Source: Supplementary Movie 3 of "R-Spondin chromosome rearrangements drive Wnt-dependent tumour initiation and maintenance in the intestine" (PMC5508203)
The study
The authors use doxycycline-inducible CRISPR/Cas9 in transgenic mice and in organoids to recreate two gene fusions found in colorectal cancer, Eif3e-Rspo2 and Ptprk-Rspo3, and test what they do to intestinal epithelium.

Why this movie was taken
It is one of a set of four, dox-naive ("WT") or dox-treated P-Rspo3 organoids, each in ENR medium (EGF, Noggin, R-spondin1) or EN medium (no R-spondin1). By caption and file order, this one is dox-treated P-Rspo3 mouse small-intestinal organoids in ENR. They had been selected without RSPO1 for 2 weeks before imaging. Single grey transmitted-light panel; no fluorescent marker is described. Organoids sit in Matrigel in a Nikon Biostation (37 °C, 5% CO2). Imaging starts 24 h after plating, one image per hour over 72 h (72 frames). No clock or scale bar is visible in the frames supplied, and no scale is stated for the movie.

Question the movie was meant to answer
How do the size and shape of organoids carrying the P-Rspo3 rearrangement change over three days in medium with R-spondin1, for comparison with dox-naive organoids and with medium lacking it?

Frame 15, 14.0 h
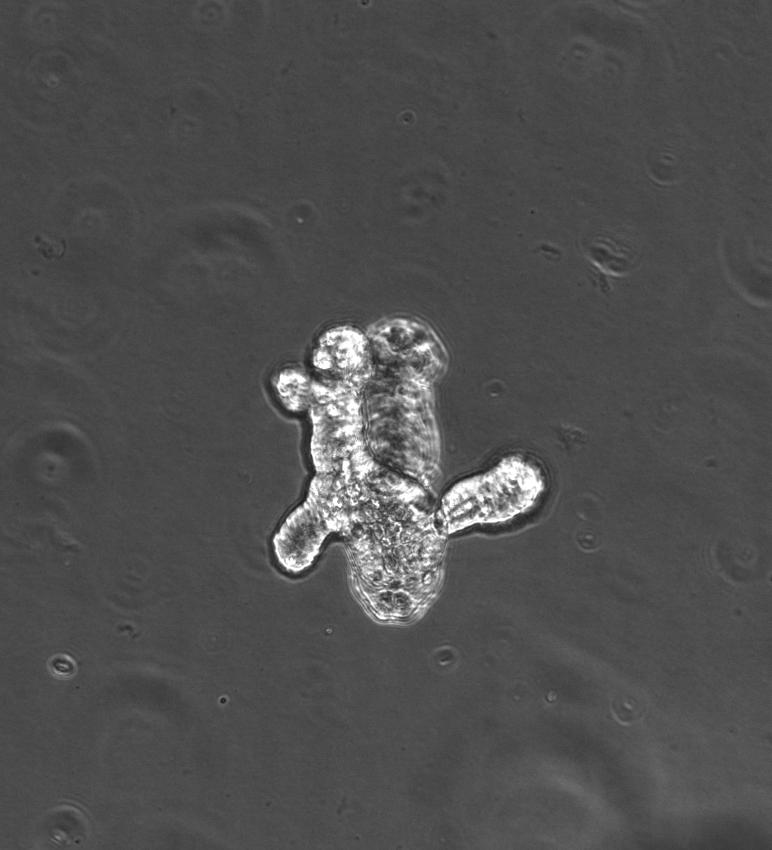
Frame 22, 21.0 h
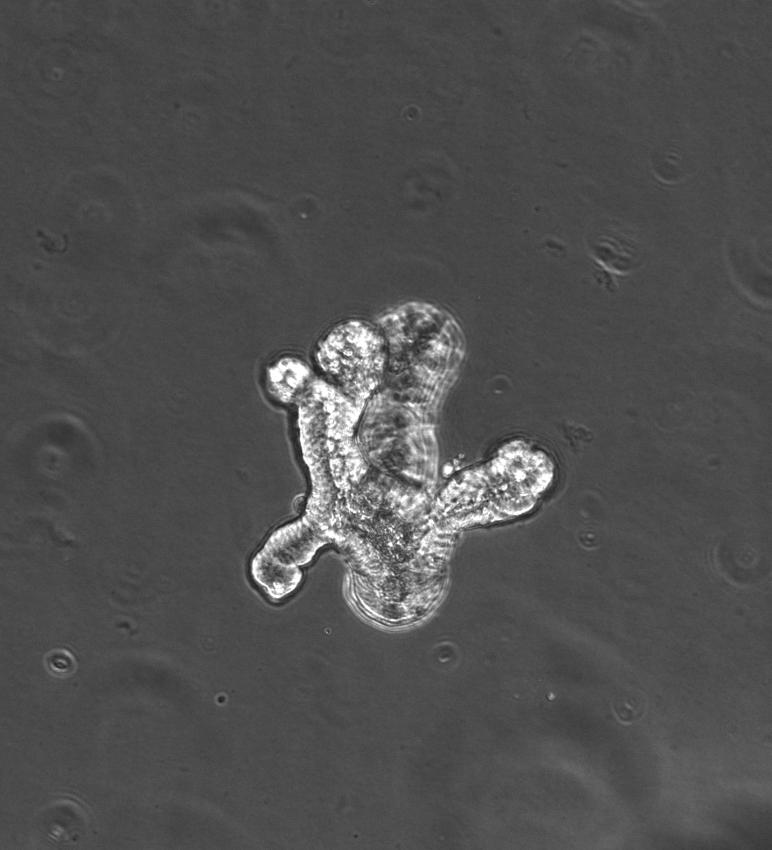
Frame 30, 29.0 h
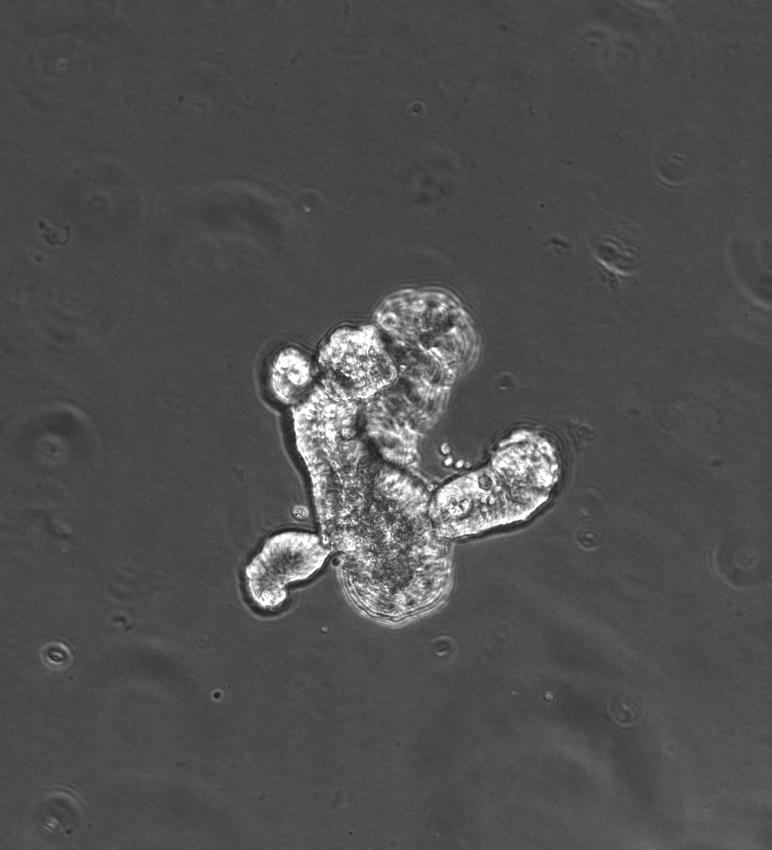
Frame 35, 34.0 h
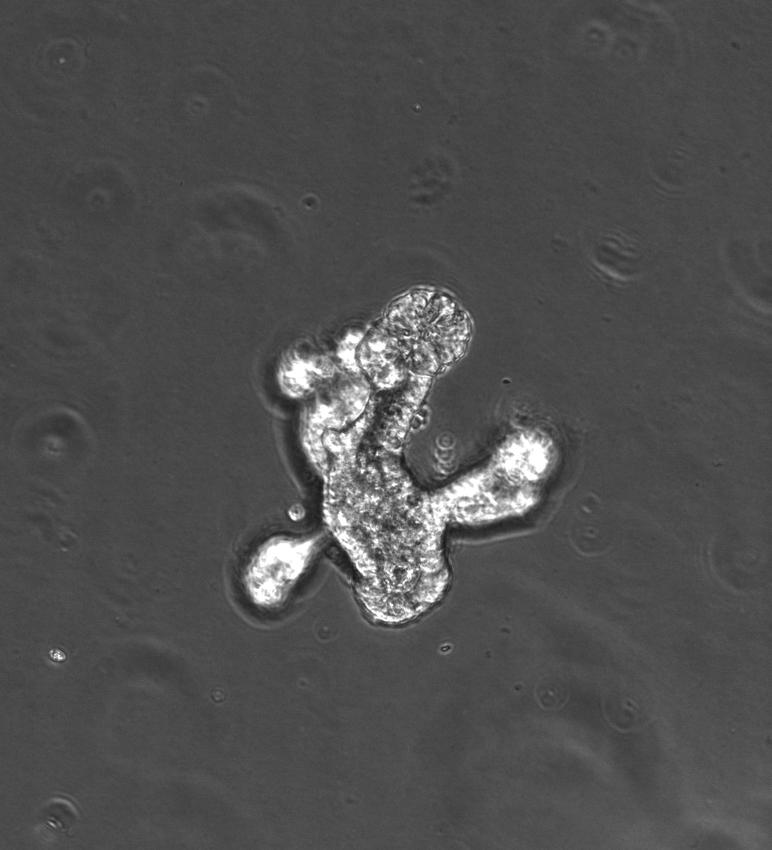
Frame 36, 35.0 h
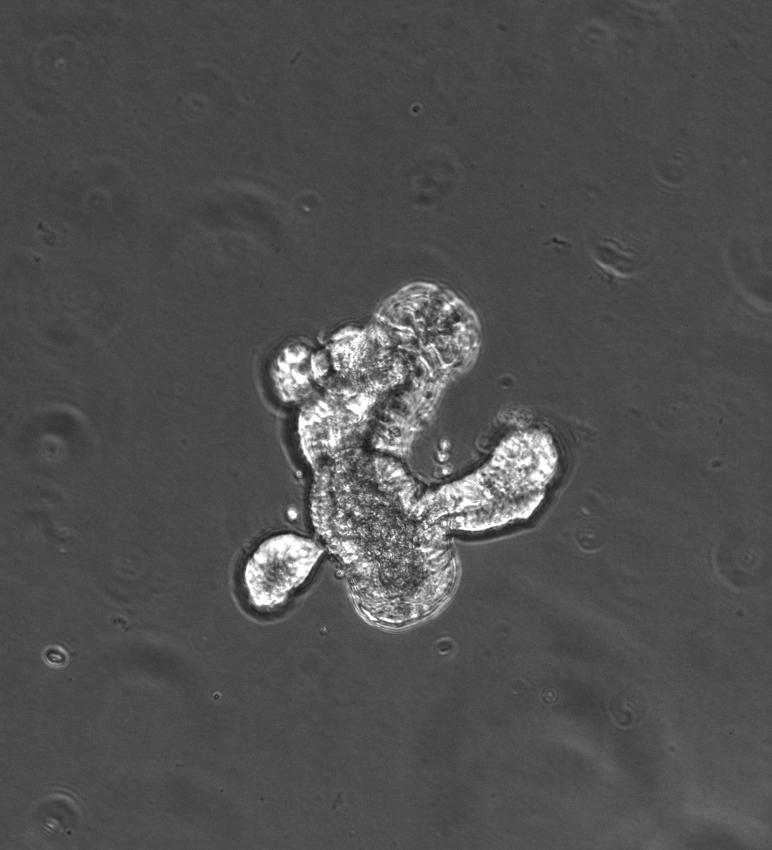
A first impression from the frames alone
Small bodies appear on the basal side just as the long bud's pinched neck opens. Seen: no bodies lie in this angle at 16 h. At 18 h two or more small refractile bodies sit there, while the neck that was tightly pinched until 16 h is broadening. A small hook-like irregularity marks this junction at 14 to 16 h. The bodies persist to about 36 h and stay near their place as the neighbouring stalk draws away. Known: intestinal epithelium normally sheds cells apically, here into the closed lumen. Basal extrusion has been reported in other epithelia with oncogenic changes, including APC defects. Inference: either a few cells left basally at a mechanically stressed junction, or the neck briefly ruptured and lumen contents leaked out. A leak would also help explain the crumpling of the adjacent deep-bud root from 22 to 28 h. The notes did not consider the direction of extrusion.

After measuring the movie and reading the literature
Small bodies outside gut organoids also in controls
A few cell-like specks appear within one hour on the outer side of this gut organoid, but similar specks appear at three other places on it and in all three of the paper's other movies, including both of unmodified organoids, so they do not by themselves point to a neck rupture or to an effect of the gene fusion.

Intestinal epithelium normally discards cells into the lumen, so cells found outside an organoid, in Matrigel, could mean reversed extrusion or a leak. The first reader saw small bodies beside the long bud of a P-Rspo3 organoid and tied them to the opening of its neck. Neither cause can be tested directly here: there is one unlabelled plane per hour, so the bodies' identity and origin stay inferred.

The bodies are real, in one cluster on one organoid. None is seen at 14-16 h; at 17 h (frame 18) two outlines sit against the bud's upper edge and a third dark body lies on or over the bud. Focus and stage were steady. By 24-33 h there are three to four, and they persist, defocused, beyond 37 h. The site is the bud's flank, 20-30 px from the notch, and the cluster moves rather than staying put. A faint dark speck occupied the angle earlier.

The link to the neck is unresolved. One column at the junction does change at frames 17-18, which favours the reader, while the bud's width slightly further out shows no step, and the width measure is noisy. The leak has little support: no plume, and no lasting fall in projected area (48,460 px at 15 h, 52,830 at 19 h, 58,389 at 24 h). With about 1,300 px of scatter, a small loss would go unseen.

The event is not special to this place or genotype. This organoid carries outer bodies at four sites, though three of the four are near bud bases, which leaves a mechanical bias possible. All three other movies show outer bodies, including both dox-naive ones. The dox-naive ENR organoid has one beside a bud neck from the first frame and gains others at 17-19 h and 24-27 h. The dox-naive EN organoid carries them before it falls apart, a weaker control because it is dying. P-Rspo3 in EN carries the most by eye, but one or two organoids per condition cannot give rates.

The likeliest account is ordinary: a few rounded or dying cells or fragments lying basally, either just released or carried into view from above or below.

The source paper uses these movies for growth and budding, and neither its text, Figure 3 nor the supplements mention the bodies. The nearest opened paper, PMC10624923, proves basal extrusion in Apc/Ras mosaic organoids. What remains new is only an unlabelled sighting. Interest is low.

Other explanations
(a) Pre-existing bodies above or below the bud, displaced into the profile as it widened: 0.27. For: the overlying body at frame 18; debris at frame 1 in Movies 1 and 4. Against: no focus change at onset, none seen in several earlier focus states.
(b) Neck rupture with leakage of lumen contents: 0.06. For: the junction does change at about frames 17-18 at x=440. Against: bodies sit on the flank, not in the notch; no plume; projected area does not show a lasting fall (frames 14-20: 50,364; 46,927; 48,460; 49,675; 51,951; 51,179; 52,830 px). The cubic-fit residual sd is about 1,300 px, so small losses would be missed, and area is a weak proxy for lumen volume. Dextran would be needed.
(c) Basal release promoted by the P-Rspo3 fusion: 0.08. For: Movie 4 seems to have the most bodies, and P-Rspo3 keeps Wnt targets up in EN where dying WT loses them (Suppl. Fig. 6). Against: 2 of 2 dox-naive movies have bodies; Axin2, Lgr5 and Ascl2 are not raised over WT in Fig. 3d. Rates cannot be compared: 1-2 organoids per condition.
(d) Freely drifting debris: 0.04. Against: abrupt arrival at the epithelium, in gel.

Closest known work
Nearest opened: PMC10624923 (passages). Labelled APC-Min/RasV12 cells leave basally in mouse intestine and organoids, mosaic and non-cell-autonomous; APC-Min/GFP and RasV12-only cells do so rarely in organoids. Same: intestinal organoid in Matrigel, cells on the basal side. Differs: Ras plus Apc, 3D confocal, identity of cells proven; no R-spondin fusion, no neck event. Left as new: only the unlabelled sighting of outer bodies in R-spondin-fusion and dox-naive organoids.
PMC4337653 (passages): loss of S1P2 signalling shifts extrusion basally in epithelia and cysts (HPAF II, HBE, MDCK).
PMC8278394 (passages): wild-type cells extruded into the lumen in mixed organoids; opposite direction.
Not opened, abstracts only: PMC7349681, PMC12247696, PMC6030118, PMC11999871.
Ten searches found no paper on bodies at bud necks of R-spondin-fusion organoids.

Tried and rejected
Minimum neck-width trace: wrong contours, overlap with the deep body. Column widths and kymographs: no step at x=464, a visible change at x=440; x=456 widths include the bodies; the control column drops out in several frames. Mask-based count of extra bodies: merges with the bud halo. Blob detector: misses frames 18 and 35-37. Gel reference from a fixed debris patch: correlation 0.35-0.67 after frame 17, unreliable. Area: usable to about frame 34, focus-sensitive throughout. Rates by genotype: not possible with 1-2 organoids per condition.

